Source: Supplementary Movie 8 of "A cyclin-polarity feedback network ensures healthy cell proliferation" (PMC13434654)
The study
The authors mutate the lipid-binding sites of Bem1 and Cdc24, a scaffold and an activator of the polarity GTPase Cdc42, and test how this affects cell polarity and the cell cycle in Saccharomyces cerevisiae.

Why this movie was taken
It follows polarity and cell cycle progression together in single cells. Cells were arrested in G1 with alpha-factor, treated with auxin for the last 30 min to degrade a tagged Bem1, leaving either normal or mutant Bem1, then released. Green: Sec3-GFP, an exocyst subunit used as polarity marker. White: Spc42-yomKate2, marking spindle pole bodies, used to follow the cell cycle. Grey: transmitted-light image. Five panels: A, control with normal BEM1; B, C and D, three examples of the bem1-lip cdc24-lip mutant; E, the same mutant with cdc28-Y19F, a Cdk1 that cannot be inhibited by Tyr19 phosphorylation. Fluorescence is shown as maximum projections of z-stacks. Clocks are in hours:minutes, one per panel; they start at 0:00 and end at different times (2:00 to 4:30), with frames apparently 5 min apart. Scale bar 5 µm.

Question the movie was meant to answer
How do Sec3 and the spindle pole bodies behave over time in each strain, and how do their timings compare?

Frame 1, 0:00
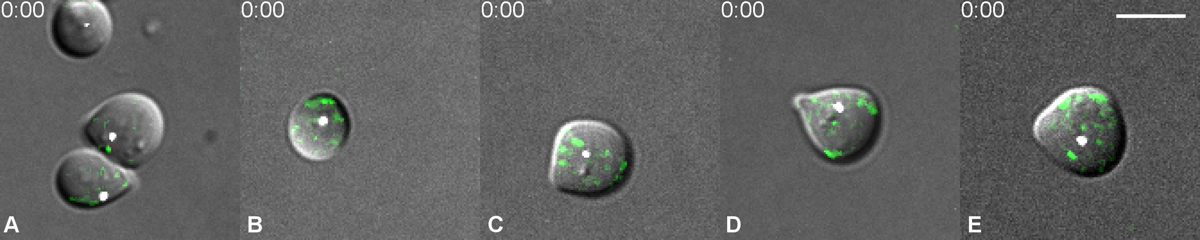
These yeast cells must choose one site to bud and coordinate that choice with the nuclear cycle. Normally, G1 cyclin–Cdk1 triggers polarization: Cdc24 activates Cdc42, and the scaffold Bem1 holds Cdc24 near active Cdc42, so activation feeds on itself until one patch wins. Cdc42-GTP and PI(4,5)P2 then recruit Sec3, and the exocyst tethers secretory vesicles where the bud will grow. Meanwhile the spindle pole body duplicates, and its copies separate to form a spindle. The lipid-binding mutations test whether Bem1 and Cdc24 need direct membrane contact to build that patch. If budding fails, the morphogenesis checkpoint kinase Swe1 is known to restrain Cdk1 through Tyr19, which Cdc28-Y19F cannot obey, so strain E asks whether any mitotic delay depends on that brake.

At release, the cells are unbudded and in G1. Each main cell shows one Spc42 focus, so its poles have not separated, though a duplicated side-by-side pair would probably look the same. Pointed mating projections in A, D and E record earlier pheromone-directed growth; B is rounder and C more angular. Sec3 is scattered in several cortical patches, with no dominant cap even at the projections, so neither control nor mutant cells have yet established a bud site.

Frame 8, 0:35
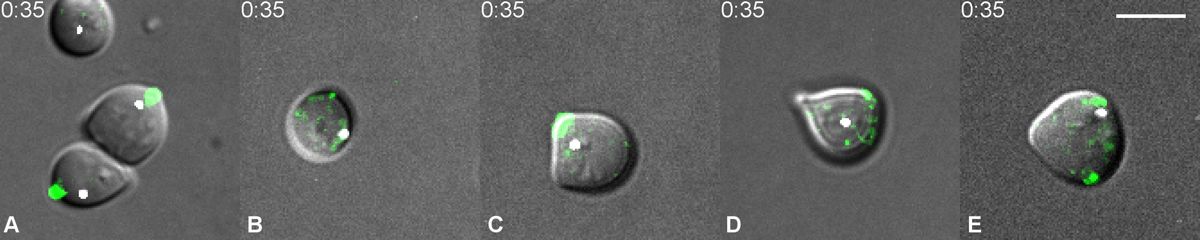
The control cells have broken symmetry: within about 10 min, scattered Sec3 collapses into one compact cap per cell. Foci are still dispersed at 0:25, a cap about 1.5 µm wide holds nearly all detectable Sec3 at 0:30, and it still dominates in both lower cells at 0:35, at the end opposite the mating projection. Such an abrupt, winner-takes-all change fits Cdc42 positive feedback, with growth probably about to start there; a distinct bud is not yet clear.

The mutants can gather Sec3 but have not focused it into one tight site. In D, a cluster forms by 0:20, then gives way to patches along another flank; in E, clusters come and go and two opposite sites remain. C biases Sec3 to one corner from about 0:15, earlier than the control's cap, but as a broad patch that becomes a crescent beside weaker sites, while B stays scattered. Weak membrane binding of Bem1 and Cdc24 probably lets patches start without stabilizing or focusing them.

Each cell still shows one Spc42 focus, so no pole separation is resolved. E resembles the other mutants so far, as expected if Cdk1-Tyr19 control matters later.

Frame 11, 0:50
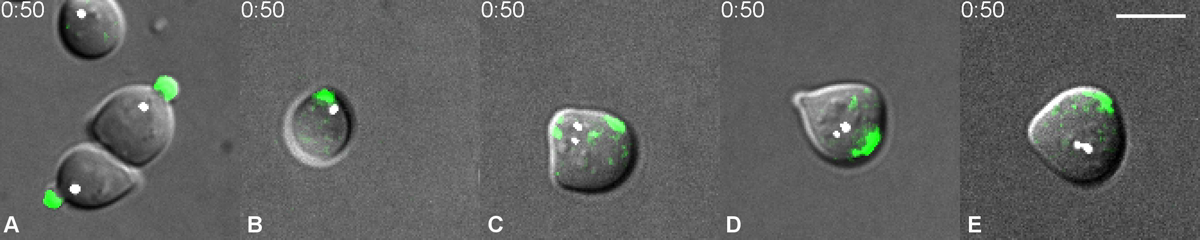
The control cells have turned polarity into growth: at each Sec3 cap a small bud projects beyond the mother outline by about 0:45, and Sec3 fills it. The site has not moved since 0:30–0:35, so exocytosis is probably concentrated there.

The mutants reach this stage unevenly. B gathers scattered Sec3 into one cap between 0:40 and 0:45 and holds it in place, about 15 min later than the control. D forms a cap at 0:40, but it spreads into a wide crescent. C loses its corner crescent by 0:45 and rebuilds patches, the strongest on the opposite shoulder, while E drops one of its two sites and keeps a broad one. None has a clear bud. In C, D and E this fits patches that form but are poorly focused or anchored; B's cap looks stable, so the defect varies from cell to cell.

Their nuclear cycle nevertheless advances. Two Spc42 foci appear in C at 0:45 and in D and E by 0:50, roughly 1 µm apart or less, suggesting short spindles; A and B still show one. Pole separation therefore does not wait for budding, and since C and D retain Tyr19, any Swe1 brake has not blocked this step.

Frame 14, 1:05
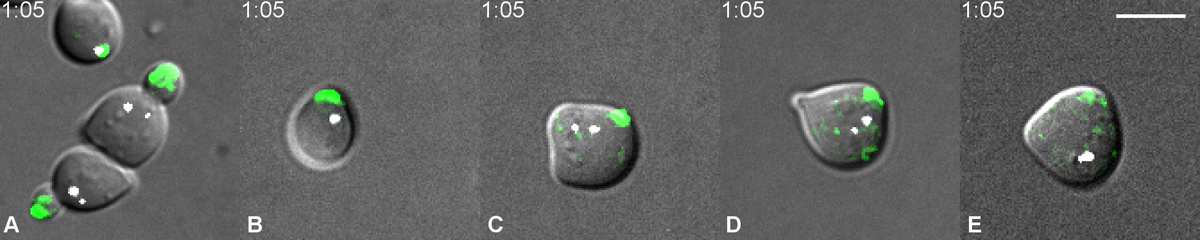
The control cells now run budding and spindle assembly in sequence. Their buds enlarge while Sec3 withdraws from the bud base into a cap over the tip, as expected for apical growth. Only afterward do the poles separate, at 1:00 in the upper budded cell and 1:05 in the lower. One Spc42 focus is dimmer in each pair, probably the newer pole; in other work, slowly maturing Spc42-RFP marks pole age in this way (PMC7669271). The rounder neighbour reaches a compact Sec3 cap only at 1:05.

C and D are not short of polarization attempts but of lasting ones. D dissolves its broad crescent while Sec3 builds up at another corner, suggesting patches compete for a shared pool; C loses its rival flank patch and keeps one shoulder. E's site fragments. B's cap stays in place with nearly all the cell's Sec3, but at 2–2.5 µm it is wider than the control's 1.5 µm cap and makes no clear bud, so its defect is probably in focusing rather than in holding a site.

C, D and E thus separated their poles before budding, and before the control did. E's two foci merge again at 1:05, more likely its short spindle tilting in projection than collapsing. B still shows one focus.

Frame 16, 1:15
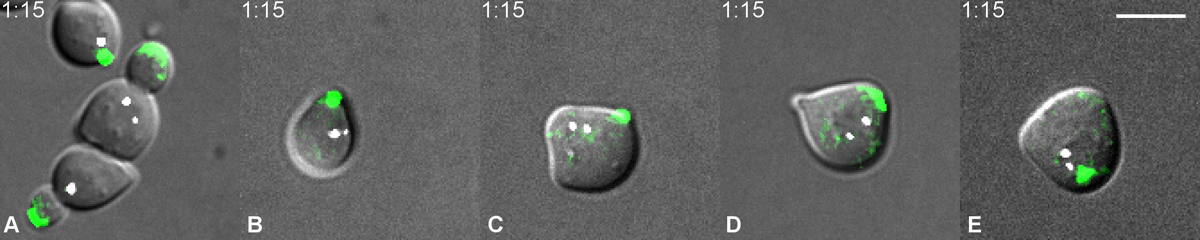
The mutants keep forming polarity sites, but how long each site lasts varies. E abandons its upper site: Sec3 is scattered by 1:10, then gathers into a strong patch near the opposite end at 1:15. This fits positive feedback that can restart but not hold its position. D loses its lower-corner patch, and the remaining site spreads along the flank. B and C keep their sites and tighten them; B's end also becomes more pointed, so some growth is probably focused there, though neither cell has a clear bud neck.

B's poles first separate at 1:15, about 15 min after the first control cell. E's two foci reappear at 1:10, supporting spindle tilt rather than collapse. D's pair moves to roughly 1.7 µm apart, still a short spindle.

The control's upper bud enlarges beneath a Sec3 crescent at its tip, and its spindle turns so that the brighter, probably older pole lies nearer the neck. The lower cell's dim pole is no longer resolved, while the later neighbour's cap begins to protrude, probably as a bud.

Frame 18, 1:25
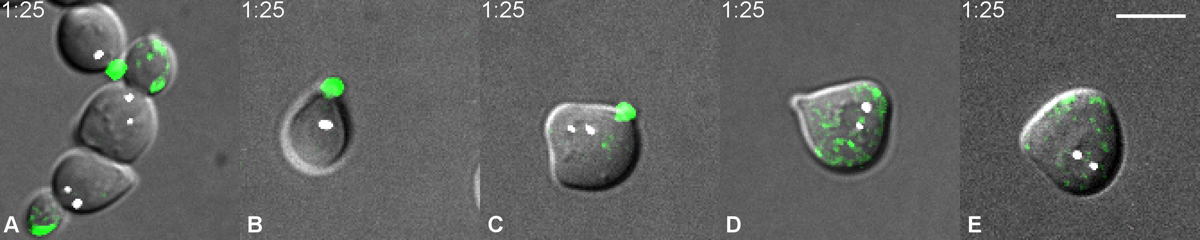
The control's upper bud is probably switching from apical to isotropic growth: its Sec3 tip crescent breaks up from 1:20 into patches around the bud cortex. In other work, mitotic cyclin–Cdk1 drives this switch by dispersing polarity factors. A patch near the neck is unlikely to mark cytokinesis, since the spindle is still short and in the mother. The lower bud keeps its tip cap, and its dim pole reappears, so that spindle probably tilted out of view.

In B and C, sustained sites now appear to drive budding: Sec3 protrudes beyond the mother outline by 1:25, about 40 min after control buds. C's poles had separated 40 min earlier, a clear reversal of the control order. B's separated only at 1:15, just as its Sec3 cap narrowed to about 1.6–1.8 µm, so in B the two events nearly coincide. Mutant patches can therefore support growth if they persist and focus.

D and E lose theirs. E's strong patch vanishes within 5 min, a weak opposite cluster follows, then Sec3 scatters; D's flank crescent dissolves between 1:20 and 1:25. Both retain short spindles of about 1.5 µm, so Tyr19 control still makes no visible difference.

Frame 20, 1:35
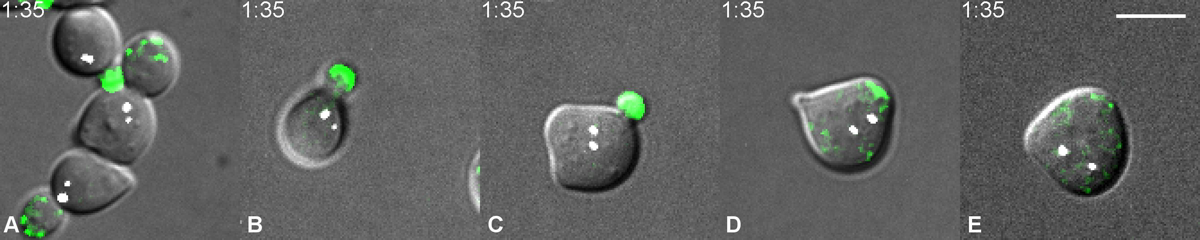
The control's lower bud now follows the upper one into dispersed growth. Its Sec3 cap slides off the tip by 1:30 and breaks into patches by 1:35, about 15 min after its sibling, probably as rising mitotic Cdk1 ends apical growth. The upper bud loses its neck-side patch, confirming that it was not cytokinetic. Both spindles remain short and in the mother. The budded neighbour's Spc42 focus lengthens to about 1.3 µm at 1:30, so its poles are probably starting to separate, again after budding.

B and C are now clearly budding. B's Sec3 has withdrawn from the bud base into a tip crescent, the same apical stage the control showed around 1:05, so once a mutant patch persists, growth downstream looks normal though late.

D is trying again: Sec3 gathers at its upper corner by 1:30 and holds to 1:35, without a bud. E stays scattered, with its poles about 2.4 µm apart from 1:30, the widest here, against 1.5 µm at 1:25. Its spindle may be lengthening, but a short spindle turning into the image plane would give the same change, so this does not yet show that Cdc28-Y19F has let the cell advance.

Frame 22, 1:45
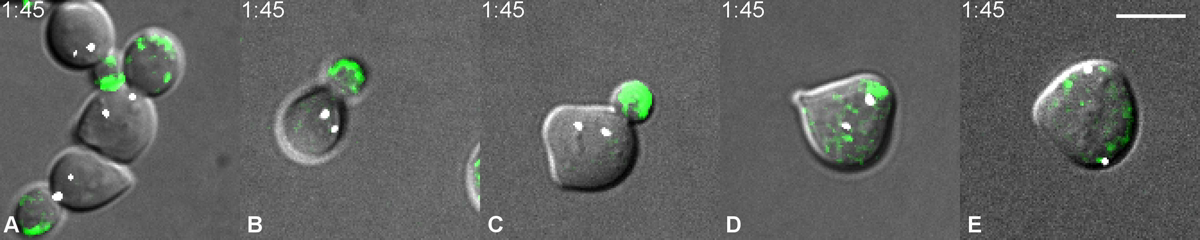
E's nucleus appears to enter anaphase without a bud. Its poles jump from about 2.4 to 6 µm apart by 1:40, then to nearly 7 µm at 1:45, almost spanning the mother. This stretch is far longer than any other spindle here and cannot be a tilt effect, unlike the 2.4 µm at 1:35, which D now matches. Without Tyr19 inhibition, Cdk1 probably lets division proceed despite failed budding, leaving both chromosome sets in one cell body; in other work, cells lacking this checkpoint divide their nucleus within one unbudded cell (PMC7876276). E's Sec3 only weakly re-gathers along one flank.

D, retaining Tyr19, also lacks a bud, but its poles reach only about 2.6 µm, fitting a Swe1 brake. Its corner Sec3 patch vanishes at 1:40 and returns by 1:45.

The control and the budded mutants B and C keep short spindles of about 1–2.3 µm while C's bud enlarges. Control spindles turn toward their necks, probably aligning for anaphase, and the later neighbour's poles, a joined doublet since 1:30, are now clearly apart.

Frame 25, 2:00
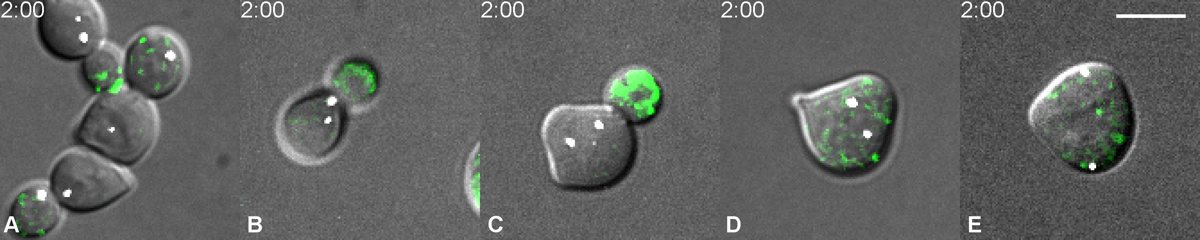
The control is dividing its nucleus across the bud neck. In the upper cell the brighter, probably older pole enters the bud by 1:50. The spindle then stretches quickly, from about 2.6 to 5.6 µm by 1:55 and nearly 7 µm at 2:00, with one pole in each compartment. The lower cell's bright pole crosses only at 2:00, its spindle still about 2 µm, so it is just inserting.

E stays at about 7 µm, probably limited by cell length, with Sec3 scattered. In other work, the spindle position checkpoint delays mitotic exit when no pole enters a bud. Both E and the upper control took roughly 50 min from pole separation to elongation, so Cdc28-Y19F appears to restore near-normal timing without a bud.

D and C, which retain Tyr19, exceed 70 min with poles only about 2.5 µm apart, strengthening the Swe1-delay reading. D's corner patch still flickers; C's bud grows with Sec3 spread broadly over it. B's crescent disperses by 1:50, and its spindle now points to the neck.

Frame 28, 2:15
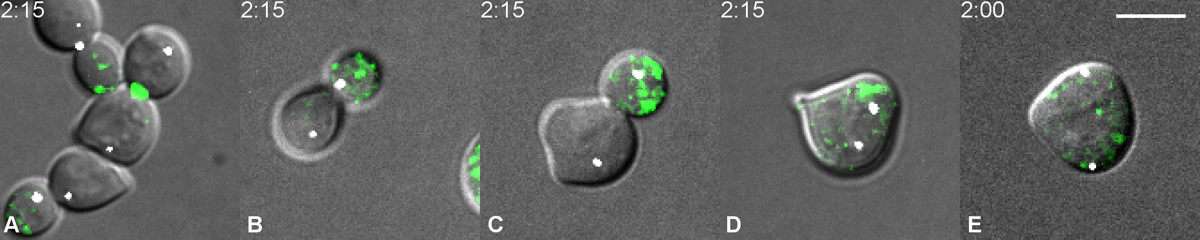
The control's upper cell is leaving mitosis. As its spindle reaches 8–9 µm, Sec3 leaves the bud cortex at 2:05 and forms a bright patch at the bud neck from 2:10 to 2:15. This probably directs exocytosis to membrane and septum building for cytokinesis; in other work, falling mitotic Cdk1 lets polarity factors and the exocyst move to the neck (PMC4951512). The lower cell's 2 µm spindle spans its neck without elongating.

The budded mutants now enter anaphase. C's poles separate from about 2.4 to 3.3 to 6 µm between 2:00 and 2:10, and one enters the bud by 2:15; B's reach about 4 µm at 2:15, with one at the neck. Elongation begins roughly 80 min after pole separation in C and 60 min in B. B lies within the control's own spread, since the upper cell took about 55 min and the lower has not elongated after 70; only C looks slow. Both elongate 40–50 min after budding, sooner than the upper control's 70 min, so their nuclear cycle shows no clear sign of waiting on bud growth.

D, unbudded, keeps a spindle under 3 µm after 85 min while its corner patch dissolves and re-forms. E's clip has ended, its last image held at 2:00.

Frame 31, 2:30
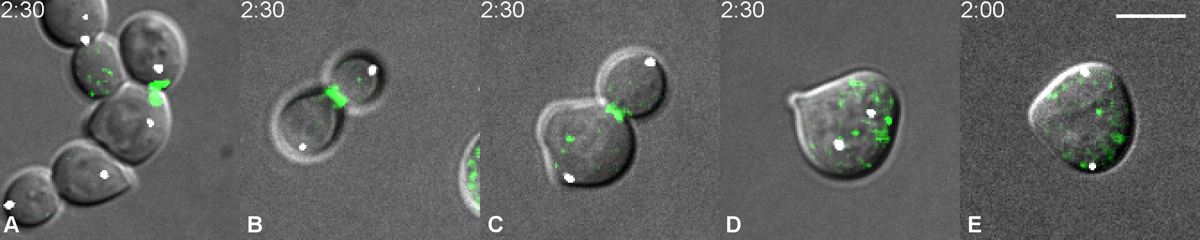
The control's upper cell has completed mitotic exit: its poles spring back from 8 to 5 µm by 2:20 and to below 4 µm by 2:25, showing that the long spindle has come apart. The neck Sec3 then splits into two lobes by 2:30, one on each side, probably serving separate membrane and septum growth in mother and daughter.

B and C now reach the stage this cell entered at 2:10. Their spindles extend to about 7.5 and 10 µm, and Sec3 leaves the bud for the neck in one frame, 2:25 to 2:30. That is 15–25 min after elongation began, as in the control, so late mitosis seems little affected by the lipid-site mutations.

The control's lower cell elongates only from 2:20, about 75 min after pole separation. The control therefore ranges from 55 to 75 min, including B's 60 and falling just short of C's 80, so neither budded mutant shows a clear anaphase delay.

D, 100 min after pole separation, remains unbudded with a roughly 3 µm spindle. Its corner patch has dissolved into scattered Sec3, with small clusters along the adjoining flank.

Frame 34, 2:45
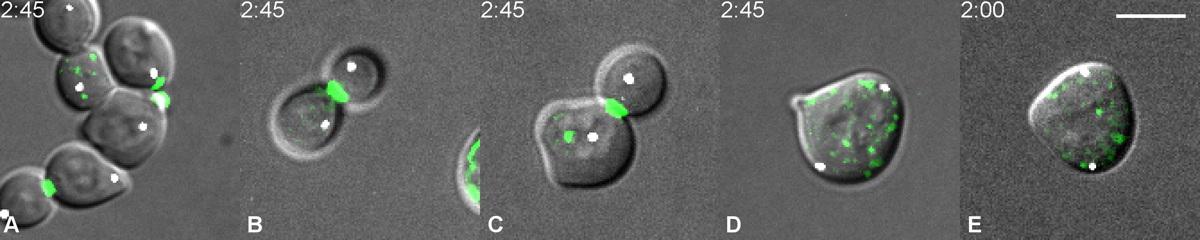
D, still unbudded and with Tyr19 intact, has entered anaphase: its poles jump from about 3.3 to 6 µm by 2:35, then slow to 7.5 µm, spanning the one cell body as in E. It took about 105 min from pole separation, against 50 in E, so the block was a delay, not permanent. A Swe1 brake that eventually gives way fits, though these are single cells. Its Sec3 stays scattered, with no neck to target.

B and C have completed mitotic exit. Their poles recoil steadily, to about 5 µm by 2:45, so the spindles have disassembled, while Sec3 stays as one compact neck bar, probably supporting septum building.

The control's lower cell sends Sec3 to its neck at 2:40, 20 min after elongation began, with its spindle still long. The later neighbour passes a pole into its bud at 2:40 and elongates to about 6 µm by 2:45. In the upper pair, the mother's Sec3 tightens into a protruding patch beside the neck by 2:40, possibly an axial next bud, while the daughter's remains weaker.

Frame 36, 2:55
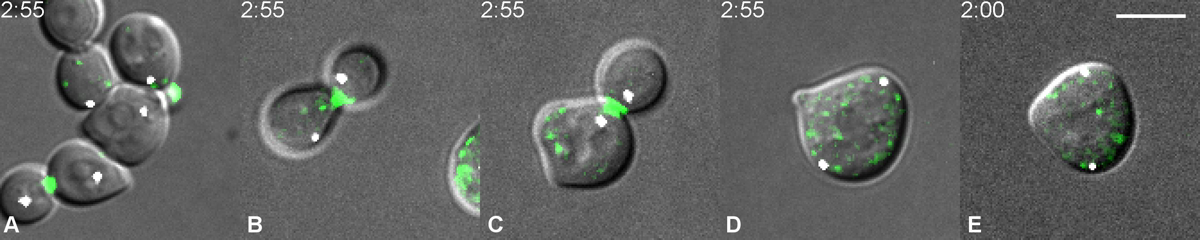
The control's upper mother is probably starting its next cycle. Its Sec3 patch beside the old neck now protrudes beyond the cell outline, about 30 min after spindle disassembly, supporting an axial new bud, while Spc42 remains one focus. Again, budding precedes pole separation. The daughter's Sec3 shrinks to faint spots; daughters are known to linger in G1.

The control's lower pair has completed mitotic exit: its poles recoil from about 8.4 to 5.6 µm, mostly after 2:50, while Sec3 stays at the neck. The later neighbour's leading pole reaches the far end of its bud, whose cortical Sec3 thins without a clear neck band yet.

In C, both poles move up to the neck by 2:55, leaving them about 2.6 µm apart, and B's bud pole also approaches it; cytoplasmic microtubules probably pull them there. Both mutants keep neck Sec3, but the scattered spots in their mothers show no new dominant site.

D stays at about 7.4 µm with scattered Sec3, so mitotic exit is not evident.

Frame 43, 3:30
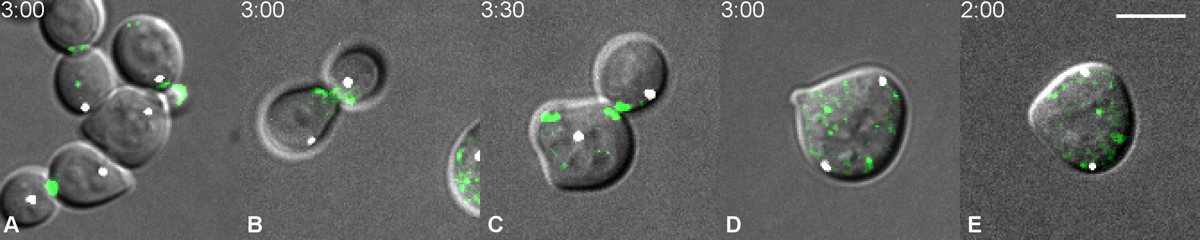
C's mother is attempting its next polarity cycle, with the same unsteady patch behaviour as the first. Its single neck bar splits by 3:05, fitting mother–daughter separation. Scattered Sec3 then condenses by 3:10 into a strong patch on the far shoulder. That patch stays on the shoulder for 20 min but spreads into a crescent at 3:25 and shrinks at 3:30, without a clear bud. The control mother instead chose a site beside its old neck, so axial landmarks may guide mutant polarity poorly, though this is one cell. C's mother pole withdraws from the neck by 3:00, so its approach was transient. Each cell has one Spc42 focus, while the daughter's Sec3 remains faint.

The other clips end at 3:00. The control's new bud is still marked by concentrated Sec3, and the later neighbour now has a neck band. B's neck Sec3 breaks into patches either side of the neck. D ends unbudded, poles still about 7 µm apart, without visible mitotic exit.

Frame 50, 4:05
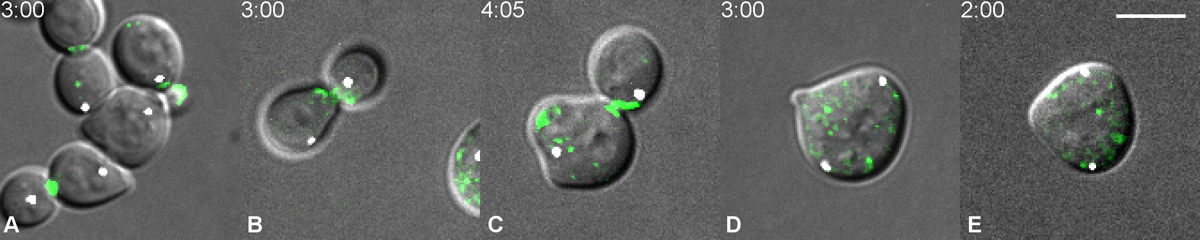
C's mother can hold a polarity zone but does not focus it into a bud site. Its shoulder Sec3 patch, present since about 3:10, slides down the flank by 3:35, splits into two lobes at 3:40, merges into one broad patch by 3:55, then breaks up and partly re-forms by 4:05. No bud projects after some 55 min, although control buds appeared within about 20 min of their first cap. Local Cdc42 feedback probably restarts within this zone without one winner.

The mother's Spc42 focus moves from the cell centre toward this flank by 3:40 and stays on that side, probably drawn by cytoplasmic microtubules. It remains single, so no pole separation is resolved.

Beside the old neck, Sec3 strengthens on the daughter's side from 3:35, next to her pole, while the mother-side lobe fluctuates. This could be an axial site in the daughter or prolonged septum work; without a bud, they cannot be distinguished.

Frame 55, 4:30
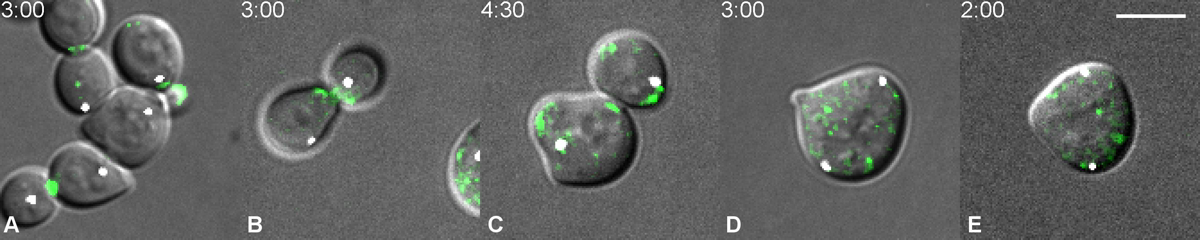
C's mother and daughter have come apart: between 4:10 and 4:15 the daughter swings around on the mother, so the septum has probably been digested and no longer holds them rigidly. The neck bar's splitting at 3:05 therefore marked an earlier step, not physical separation.

The daughter's Sec3 and pole turn with her, while a smaller Sec3 lobe stays at the mother's side of the old neck. Her strong patch is thus her own cortical site, now exposed beside the birth scar, which favours an axial polarity site over prolonged septum work. It thins by 4:30, just as a second cluster appears at her opposite end. That single frame may show renewed patch competition.

The mother still keeps a broad, shifting flank zone, without a bud 80 min after it formed. Both cells retain one Spc42 focus, so neither has visibly separated its poles by the clip's end. Unstable focusing thus recurs after a successful division, in this one example. The other clips have ended.

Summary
In budding yeast, Cdc42 feedback selects one growth site while Cdk1 drives the nuclear cycle. After G1 release, the two main control cells gathered scattered Sec3 into one cap (0:30–0:35), budded by about 0:45, and separated their poles at 1:00–1:05. The upper cell entered anaphase through its neck at about 1:55, recruited Sec3 there by 2:10, and disassembled its spindle by 2:20–2:25. The lower cell elongated its spindle only from 2:20.

The mutants differed in severity; the authors chose B, C and D as examples with no, mild and severe polarity defects. B held one Sec3 cap from 0:45, though late and at first broad. C, D and E lost, moved or broadened theirs, so Bem1 and Cdc24 membrane binding probably helps focus and stabilize one site. B and C budded by about 1:25 and elongated spindles across the neck at 2:05–2:15. D never budded and held a short spindle until 2:35. E, with Cdc28-Y19F, also failed to bud but elongated its spindle at 1:40. This fits a Swe1 brake through Tyr19 that delays D without blocking it permanently. C's mother repeated the unstable polarity after division and had no new bud at 4:30.

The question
The movie answers this partly. The control caps, buds and then separates poles, whereas C, D and E separate poles before any bud (0:45–0:50); in B the two events nearly coincide (1:15). Unbudded anaphase is visible in E at 2:00 and D at 2:45. Pole separation to elongation took about 55–75 min in the two main control cells, 60 in B, 80 in C, 105 in D and 50 in E. D and E support a Tyr19-dependent delay, but B and C overlap or nearly overlap the control. Delay length also varies: in the study's Movie 9, an unbudded mutant with the same lipid-site changes took about 140 min, and one also carrying cln2-24A about 105. With one cell per mutant panel, and no Swe1 or Tyr19 readout, neither frequencies nor mechanism are established. The unequal clip lengths also leave mitotic exit in D and E unresolved.

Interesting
1. C and D separated their poles at 0:45–0:50, before the control, while small B waited until 1:15. Cell size or G1 timing may set this step independently of polarity. Low confidence; measure volume, Whi5 exit and pole separation in many cells.

2. B and C sent Sec3 to the neck 15–25 min after elongation began, like the control. Cytokinetic targeting may need these lipid sites less than bud-site polarity does. Moderate confidence for the timing, low for the mechanism; image septins, Myo1 and Cdc42-GTP, and degrade Bem1 at anaphase.

3. After division, C's mother formed its Sec3 zone on the far shoulder (3:10), while its daughter's patch lay beside the birth scar. A control patch beside an old neck protruded by 2:55. Weak feedback may let mothers ignore axial landmarks, or C may simply be one odd cell. Low confidence; map bud scars and Bud3 or Rsr1 across many mutant pairs, with and without pheromone arrest.

